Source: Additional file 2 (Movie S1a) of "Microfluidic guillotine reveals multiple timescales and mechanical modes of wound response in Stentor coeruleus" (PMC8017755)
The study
The authors push living Stentor through a microfluidic channel onto a blade (a "guillotine") that bisects each cell along its long axis. They then measure how long wounds take to close, film the wounded cells, and test chemicals that act on cilia or on contractile fibres. Slow flow (about 1.4 cm/s at each blade) is called Regime 1 and faster flow (about 6.3 cm/s) Regime 2.

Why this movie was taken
It is part of the basic description of what cells do after being cut. It shows a cell wounded in Regime 1; no chemical treatment is mentioned for it. Single brightfield panel, no fluorescent marker, filmed with a high-speed camera on an inverted microscope, in a well of the device or a coverslip well on top of it (which one is not stated). The printed clock runs from 0.0 to 104.4 s; whether zero is the moment of cutting is not stated. Scale bar 200 µm.

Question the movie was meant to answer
What, if anything, happens to the shape and movement of the cell and to its wound in the minutes after cutting?

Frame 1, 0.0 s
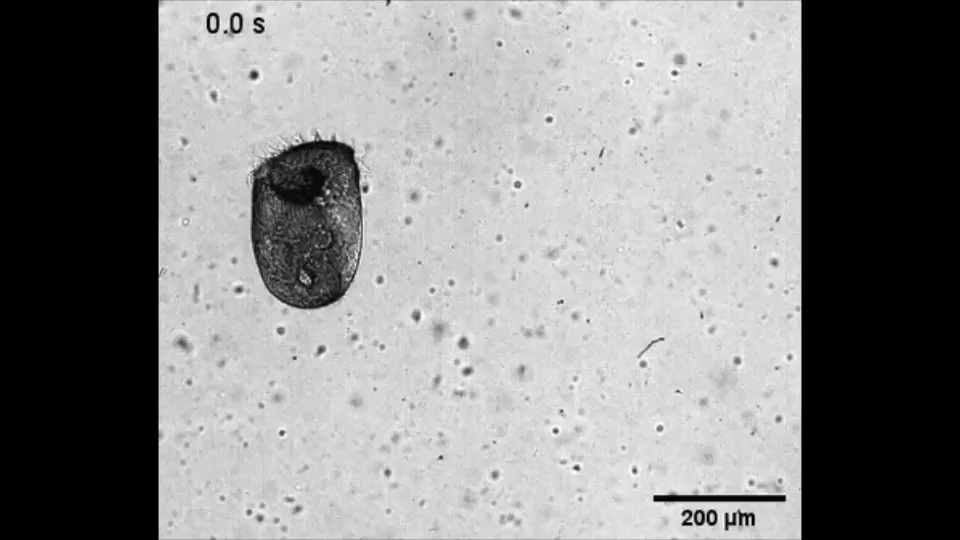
Stentor is a single giant cell that must survive a hole in its own surface, since no neighbouring cells can close it. At its front, a band of fused cilia (the membranellar band) beats up currents that sweep food into the oral pouch and can add thrust, while rows of shorter body cilia do most of the swimming (PMC7017328). Those rows run lengthwise along the cortex, alternating with pigment granules. Beneath them lie microtubule bundles (km fibres), which support extension, and calcium-triggered contractile fibres (myonemes), which in intact Stentor shorten the trumpet-shaped body within milliseconds (PMC9663998). Cutting breaches both membrane and cortex, so cytoplasm can escape and calcium can enter. The movie asks whether cilia and contractile fibres then change the cell's shape and movement in ways that might help bring wound edges together.

Here the cell is short and blunt, about 250 by 165 µm, with a rounded rear instead of a drawn-out tail and holdfast. It is probably contracted, though lost cytoplasm could also contribute. The front remains organised: cilia fringe the anterior rim, and the dense region just behind is probably the oral pouch. Rounded vacuole-like bodies lie in the cytoplasm. I see no gaping wound or escaping cytoplasm; the paler strip along one flank could be thinner or damaged cortex, but one frame cannot settle that, nor show whether the cilia beat.

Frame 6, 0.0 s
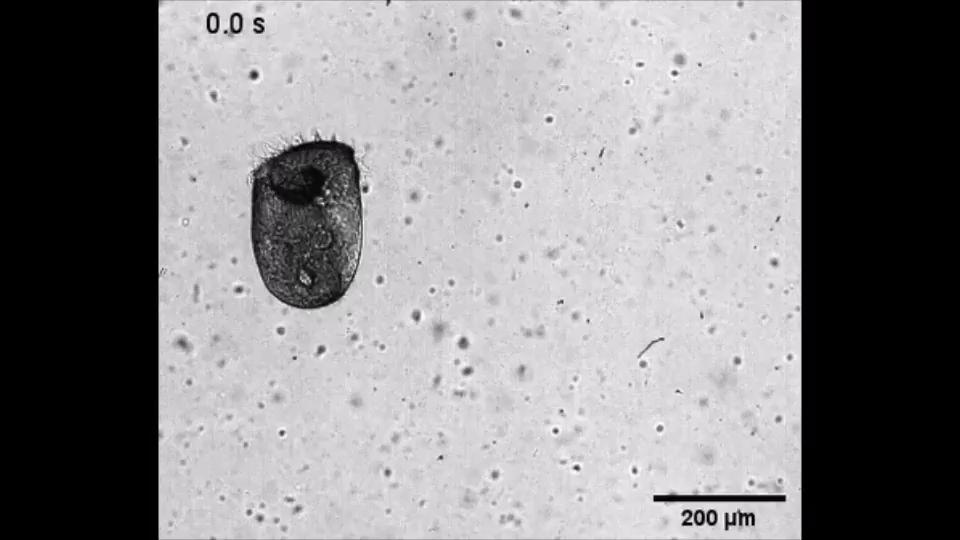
The cell shows nothing new, because this is the same recorded moment held on screen: the clock still reads 0.0 s, and body, vacuole-like bodies, surrounding particles and even individual membranellar cilia are identical. In an intact Stentor each membranelle beats about 16 times per second (PMC7017328), while this recording shows a new image only about every 0.2 s. It therefore cannot resolve a beat, and unchanged cilia here do not mean stalled cilia.

The pair says nothing about whether the contractile fibres are active or the wound is closing. The paler strip along one flank also remains unexplained. This view serves only as the starting shape against which later swimming, elongation or folding can be judged.

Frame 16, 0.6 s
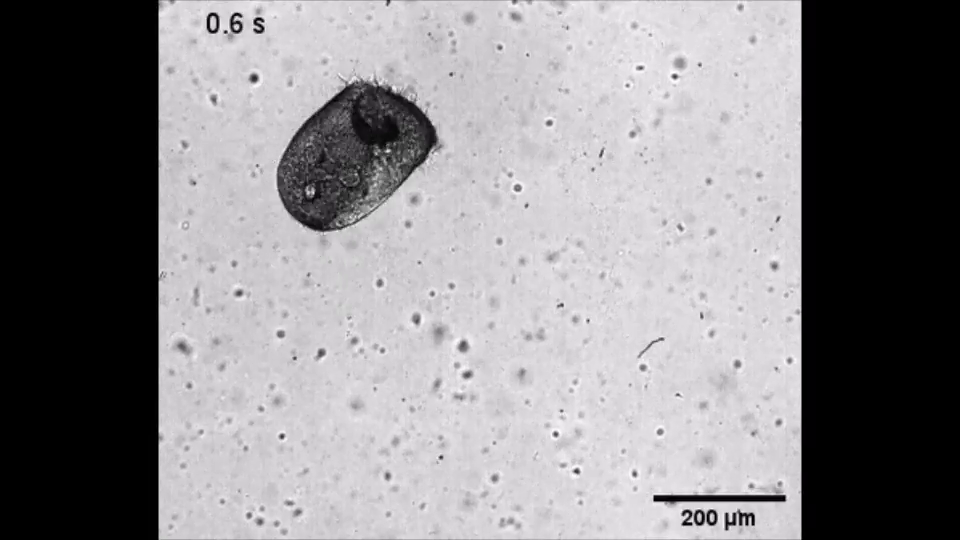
The wounded cell is swimming front first under its own ciliary power. It covers about 130 µm in 0.6 s, roughly 200 µm/s, while the particles around it stay put, so flow is not carrying it. The membranellar cilia change pose along the rim and are probably beating with the body cilia, so cutting has not abolished ciliary thrust.

The path curves: the cell swings some 40° toward its paler flank. Intact cone-shaped Stentor usually swim straight (PMC9663998). Cilia-driven bodies turn toward the side that pushes less, so cilia there may be missing or uncoordinated, though ordinary steering could do the same. The oral pouch and pale flank keep nearly the same facing, so the cell rolls little about its long axis; such rolling normally averages out a turning bias in free-swimming ciliates.

The body keeps its length within a few micrometres. No contraction, leakage or wound closure is evident.

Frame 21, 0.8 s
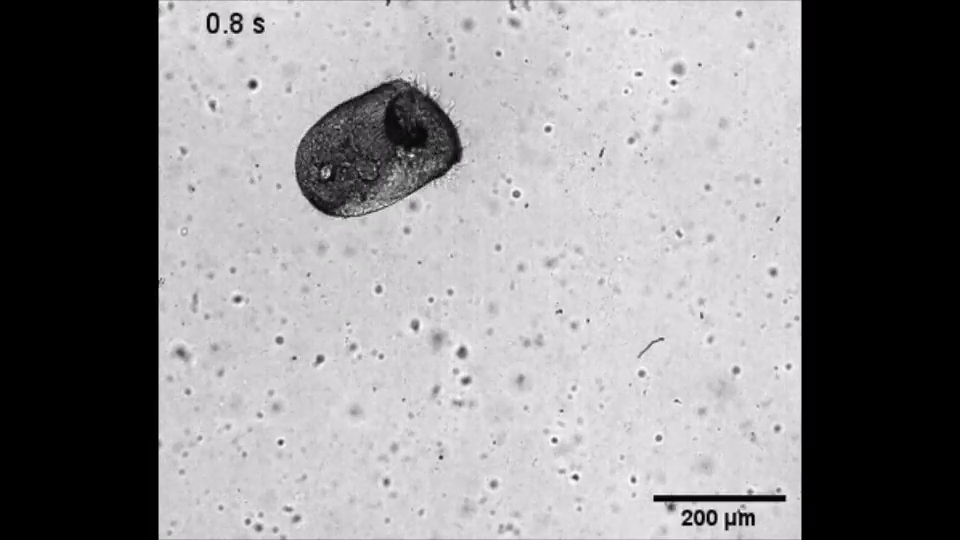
The wounded cell is still swimming front first, and its membranellar cilia have changed pose along the rim again, so they are probably beating. It advances about 40 µm in 0.2 s relative to the suspended particles, keeping its speed near 200 µm/s. Those particles shift together by about 10 µm, through slow flow or stage movement, but in another direction, so the cell is still propelling itself.

The turn toward the paler flank also continues, by another 15–20°, with pouch and flank keeping the same facing. At this rate the path would close into a circle little more than a body length across, which favours a sustained left-right imbalance in ciliary thrust over a brief steering correction. Wounding may cause it, but so might swimming near a surface.

The vacuole-like bodies and oral pouch keep their spacing, so the cell turns essentially as a rigid body. I see no contraction, folding, leakage or wound closure.

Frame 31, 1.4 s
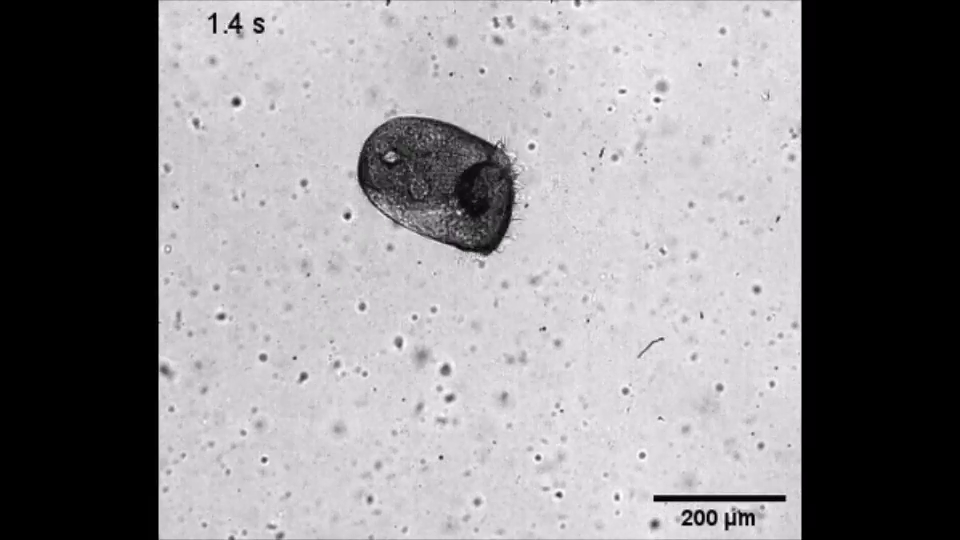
The wounded cell keeps circling under its own ciliary thrust, which strengthens the case for a lasting left-right imbalance over a passing steering correction. It turns about another 50° toward its paler flank in 0.6 s, making over 100° since the start. It advances about 120 µm relative to the suspended particles, so speed and turning rate are essentially unchanged. The particles' shared drift, at different depths, stops late in the interval while the cell continues, so stage movement now seems likelier than flow.

The vacuole-like bodies lie slightly nearer the paler flank, and more surface shows beside the oral pouch, suggesting a slight roll or tilt. Fine lengthwise striping, probably pigment stripes alternating with ciliary rows, looks orderly between pouch and vacuoles, so the cortex there is probably intact. The wound could be on the paler flank or out of view.

The front shoulder looks more sloped, but tilt could explain that. I see no contraction, elongation, leakage or wound closure.

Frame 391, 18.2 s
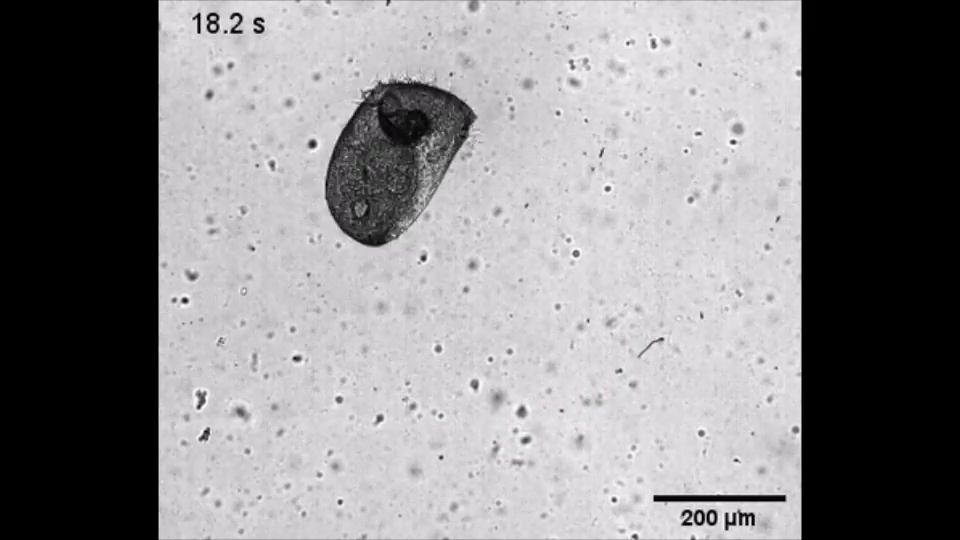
The wounded cell has gone on circling without a break, nearly four turns since 1.4 s, so a standing left-right imbalance in ciliary thrust is much likelier than a steering response. It turns toward its paler flank at about 80° per second, or one circle in roughly 4.5 s, swimming at about 210–270 µm/s around a path some 320–380 µm across. The same flank and oral pouch still face us, so the cell is not rolling steadily. A flattened body or swimming close to a surface could suppress roll, even without missing cilia.

The body has lengthened by about 5%, too little to call a regrown tail, but it shows the cell is not contracting further. The front corner by the pale flank has become angular and the flank behind it straighter, with a broader pale wedge sharply bordered by dense cytoplasm. The corner keeps this form from about 11 s through successive circles, so a passing tilt is an unlikely cause. A thin sheet or a fold of cortex near the wound would fit. The cell shows no leakage, and no closing wound edges are visible.

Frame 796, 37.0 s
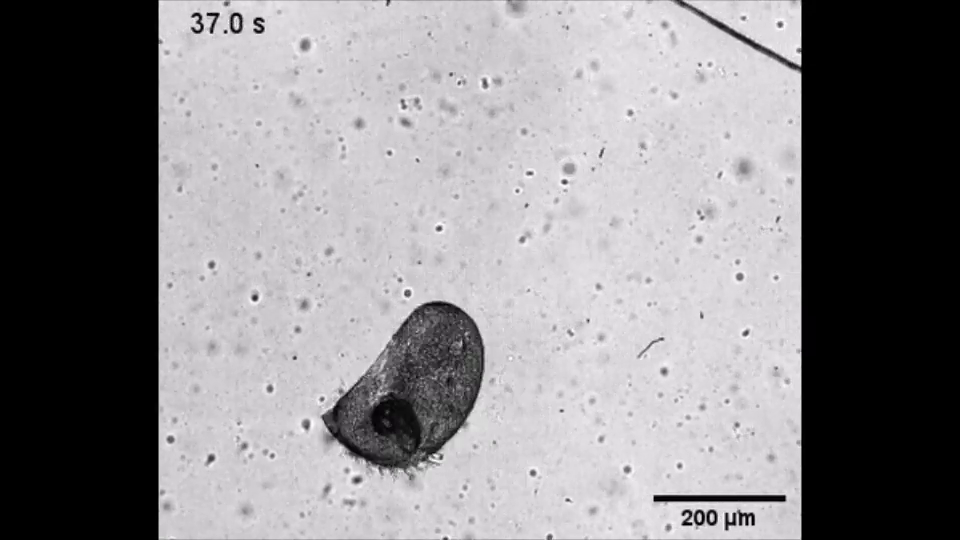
The wounded cell keeps circling toward its pale flank while its body slowly stretches and that flank flattens. It is now about 9% longer than at the start, roughly two-thirds of this gained before 18 s. A contracted Stentor normally extends again over some 16 s or more, a process linked to sliding microtubules in the km fibres (PMC9663998), so partial re-extension is plausible. Turning slackened to roughly 35–60° per second around 24–26 s, with slower swimming, then quickened to about 120–135° per second, one circle in under 3 s. Ciliary output can thus dip and recover, but the bias toward this flank never reverses.

The flank, straight earlier, is now flat to slightly concave, dipping about 12 µm, and the front corner projects as a small pointed flap. The pale wedge has narrowed to a strip beside the oral pouch. Flap and strip persist through several turns with the pouch facing the same way, so tilt alone explains them poorly. If this is the cut side, the flap may be a loose end of cortex, and inward bending could help bring wound edges together, though I cannot see those edges. Cilia still fringe the flank just behind the corner, so not all are lost there.

The cell shows no strong contraction or leakage.

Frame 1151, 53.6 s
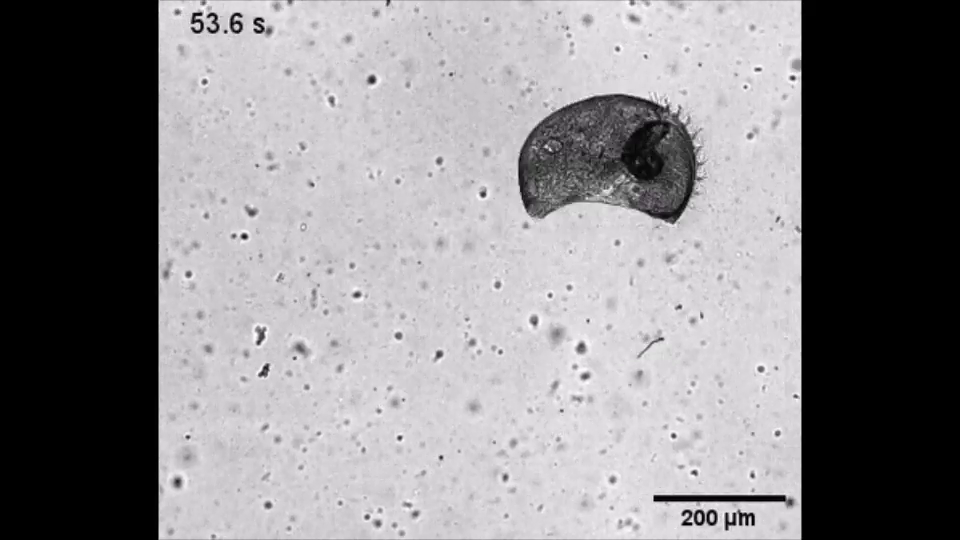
The wounded cell is now clearly bending around its pale flank, mainly by bowing its opposite side outward. The flank, flat to slightly concave at 37 s, dips about 35 µm, and the formerly rounded rear has drawn out into a sharp corner opposite the front flap. Those two corners are still about 205–210 µm apart, almost as far as when the rear corner first became distinct near 41 s, so the ends of the flank have barely approached. This shape persists through full turns with the pouch facing the same way, so a passing tilt cannot explain it.

The cell is no shorter than at 37 s, and the flank's outline has not shortened, while the convex side has lengthened and the body has broadened by about 10%. That fits poorly with myonemes simply shortening the flank. Extension of the opposite cortex, perhaps by km fibres, against a flank that cannot stretch with it explains this stage better, though a body flattening against a surface could contribute. Stentor cut by laser also appears to curl over its wound (PMC11018760), so this flank may be the cut side, but I see no edges meeting and no leakage.

The cell turns faster, near 190° per second, yet swims at roughly 240 µm/s, much as before. The bend probably tightens its circle, so the faster turning need not mean a greater ciliary imbalance.

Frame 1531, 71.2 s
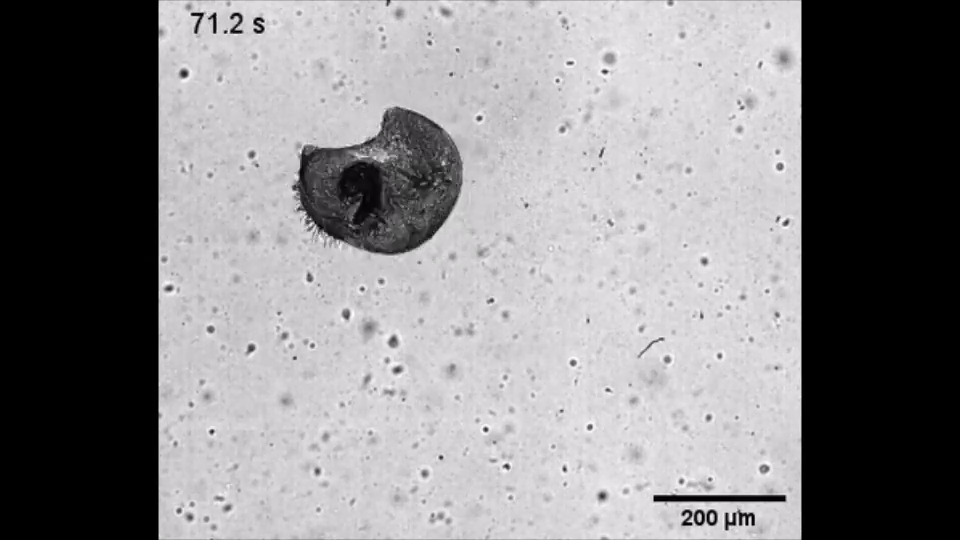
The wounded cell has folded decisively around the flank it turns toward, and most of this happened between about 59 and 67 s. In that time the front and rear corners came from about 200 to 145 µm apart, the flank's visible outline shortened by roughly a quarter, and the whole cell shortened from about 285 to 262 µm while broadening. The convex side did not shorten, so this stage does look like local shortening of the flank, unlike the earlier outward bowing. Sustained myoneme or cortical tension is plausible, though flank surface tucked out of sight would look the same. A stimulated whole-cell contraction takes milliseconds (PMC9663998), so this several-second fold is not that twitch.

A dark crease opened just behind the oral pouch at about 63 s, as the fold tightened, and by now creases radiate through the rear half; cortex buckling under the bend is a likely cause.

The cell now spins almost on the spot, at about 320° per second, while its centre circles at only 110–140 µm/s, about half its earlier speed. The cilia have not stalled; the folded body probably directs more of their push into rotation, though thrust imbalance may also have grown.

Fragments of cut Stentor are known to contract or curl about the wound (PMC11018760). If this flank is the cut side, folding is bringing its ends closer, but the notch remains open and nothing leaks.

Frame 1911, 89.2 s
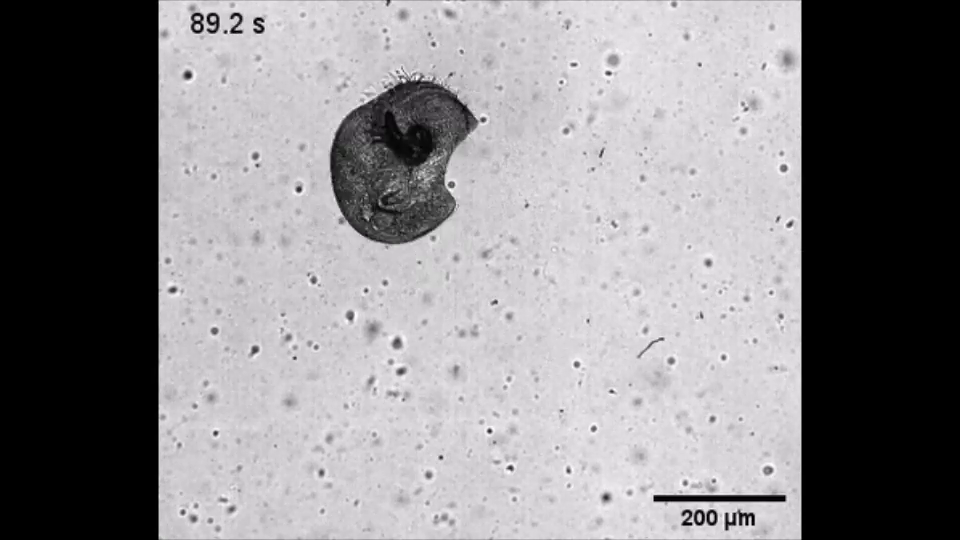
The wounded cell holds its fold, which has largely stopped tightening over these 18 s. The front and rear corners of the flank lie about 130 µm apart rather than about 140 µm, while the notch is no deeper and body length is unchanged. Whatever bends the flank, myonemes or cortical tension, may now be balanced by cytoplasmic pressure and stiff km fibres on the convex side.

The cell still completes a turn in about 1.2 s, slightly slower than at 71 s, and its centre now traces a circle about 70 µm across instead of 50 µm. Ciliary drive is therefore sustained, with a little more of it going into forward motion. Fine curved stripes are orderly across the front, suggesting intact cortex there.

The dark creases in the rear half have drawn together into a hairpin-shaped fold by about 77 s, ending at a clear body that is probably a vacuole. Because these creases developed as the cell bent, a lasting seam of tucked-in cortex is a reasonable reading, possibly near the wound. The retracted posterior pole, where ciliary rows converge, remains possible. The cell has not visibly closed its notch, and nothing leaks.

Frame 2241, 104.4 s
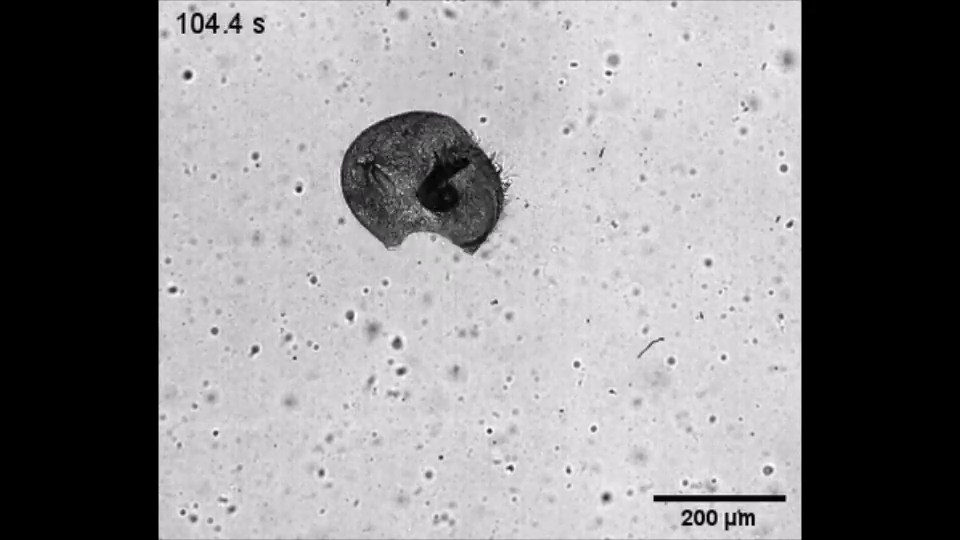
The wounded cell has settled into its folded form and keeps spinning, with no clear progress toward closing the notch. Its front and rear corners stay about 125–135 µm apart, and the notch is about as deep as before; the small differences are within what tilt could produce. Flank tension thus seems to be held, with little further shortening.

Cilia still drive a turn toward the notched flank about every 1.2 s, and the cell's centre retraces a circle only some 60 µm across. The unchanged shape and spin fit a rigid, bent body under steady ciliary thrust.

The hairpin keeps its place through a full turn, its two creases converging on the clear body near the rear margin. This durability favours the retracted posterior pole or a seam of folded cortex over passing buckling.

Over the movie, the cell has folded and traded forward swimming for spinning. Folding could help approximate wound edges, but no identifiable wound has closed, and nothing leaks.

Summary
Stentor is one cell, so it must reseal its own membrane and cortex; cilia, myonemes and km-fibre microtubules can help by moving and reshaping it. This wounded cell starts short, blunt and tailless, about 250 by 165 µm. From the outset it swims front first at roughly 200 µm/s in circles toward its paler flank, one every 4.5 s or so. Over the first 37 s it lengthens by about 9%, and that flank straightens, then turns slightly concave. From 37 to about 58 s the flank dips to about 35 µm as the convex side lengthens and the body broadens, while its ends stay about 205 µm apart. Between about 59 and 67 s the flank shortens: its corners come to about 145 µm apart and the whole cell shortens by about 8%. Apart from a slack spell near 25 s, turning quickens throughout, to one turn in about 1.2 s, as forward swimming gives way to near on-the-spot spinning. From 89.2 to 104.4 s shape and spin are nearly steady, with corners 125–135 µm apart.

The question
The movie answers this partly. Shape and movement are clear: the cell extends slightly, bows around one flank, folds within several seconds, then holds the fold, while wide circling becomes rapid spinning. It shows no millisecond whole-cell contraction and no return to a trumpet. The wound is not resolved. Stentor cut by laser appears to curl over its wound, and bisected fragments contract or curl about theirs (PMC11018760), so the folding flank is probably the cut side, but no torn edges, sealing or leaking cytoplasm can be identified, and the notch is still open at 104.4 s. An open notch need not mean an open membrane: dye exclusion put the half-life of membrane closure after such cuts near 100 s (PMC13525611), which this movie cannot show. One cell without an uncut or ciliary-inhibited control cannot prove that wounding causes the fold or that it heals.

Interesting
1. The cell folds in two stages. It first bows outward without shortening the flank, then shortens the flank by about a quarter in some 8 s and stops. This could mean km-fibre extension of one side followed by sustained myoneme or cortical tension, balanced by internal pressure. The sequence is clear; the mechanism is a guess, and flank surface tucked out of view could mimic shortening. Calcium removal or centrin knockdown, with myonemes and microtubules imaged, would test it.

2. The cell turns faster as it bends, while its circle shrinks from over 300 µm across to about 50 µm, later 65–70 µm. Body shape may redirect unchanged ciliary thrust into rotation, though cilia could also be lost or beat differently; bias toward this flank was present before the bend was visible. The link in time is strong, the cause uncertain. High-speed imaging of the beat and particle tracking around both flanks, compared with a model of the bent body, would separate these.

3. A crease opens behind the oral pouch as the fold tightens, near 63 s, and the rear creases become a hairpin ending at a clear body by about 77 s, then last to the end. It could be a seam of tucked-in cortex, perhaps near the wound, or the retracted posterior pole. I am confident it persists, not of its identity. Focus stacks with tubulin labelling to trace ciliary rows, plus a membrane-impermeant dye to mark open wounds, could distinguish them.

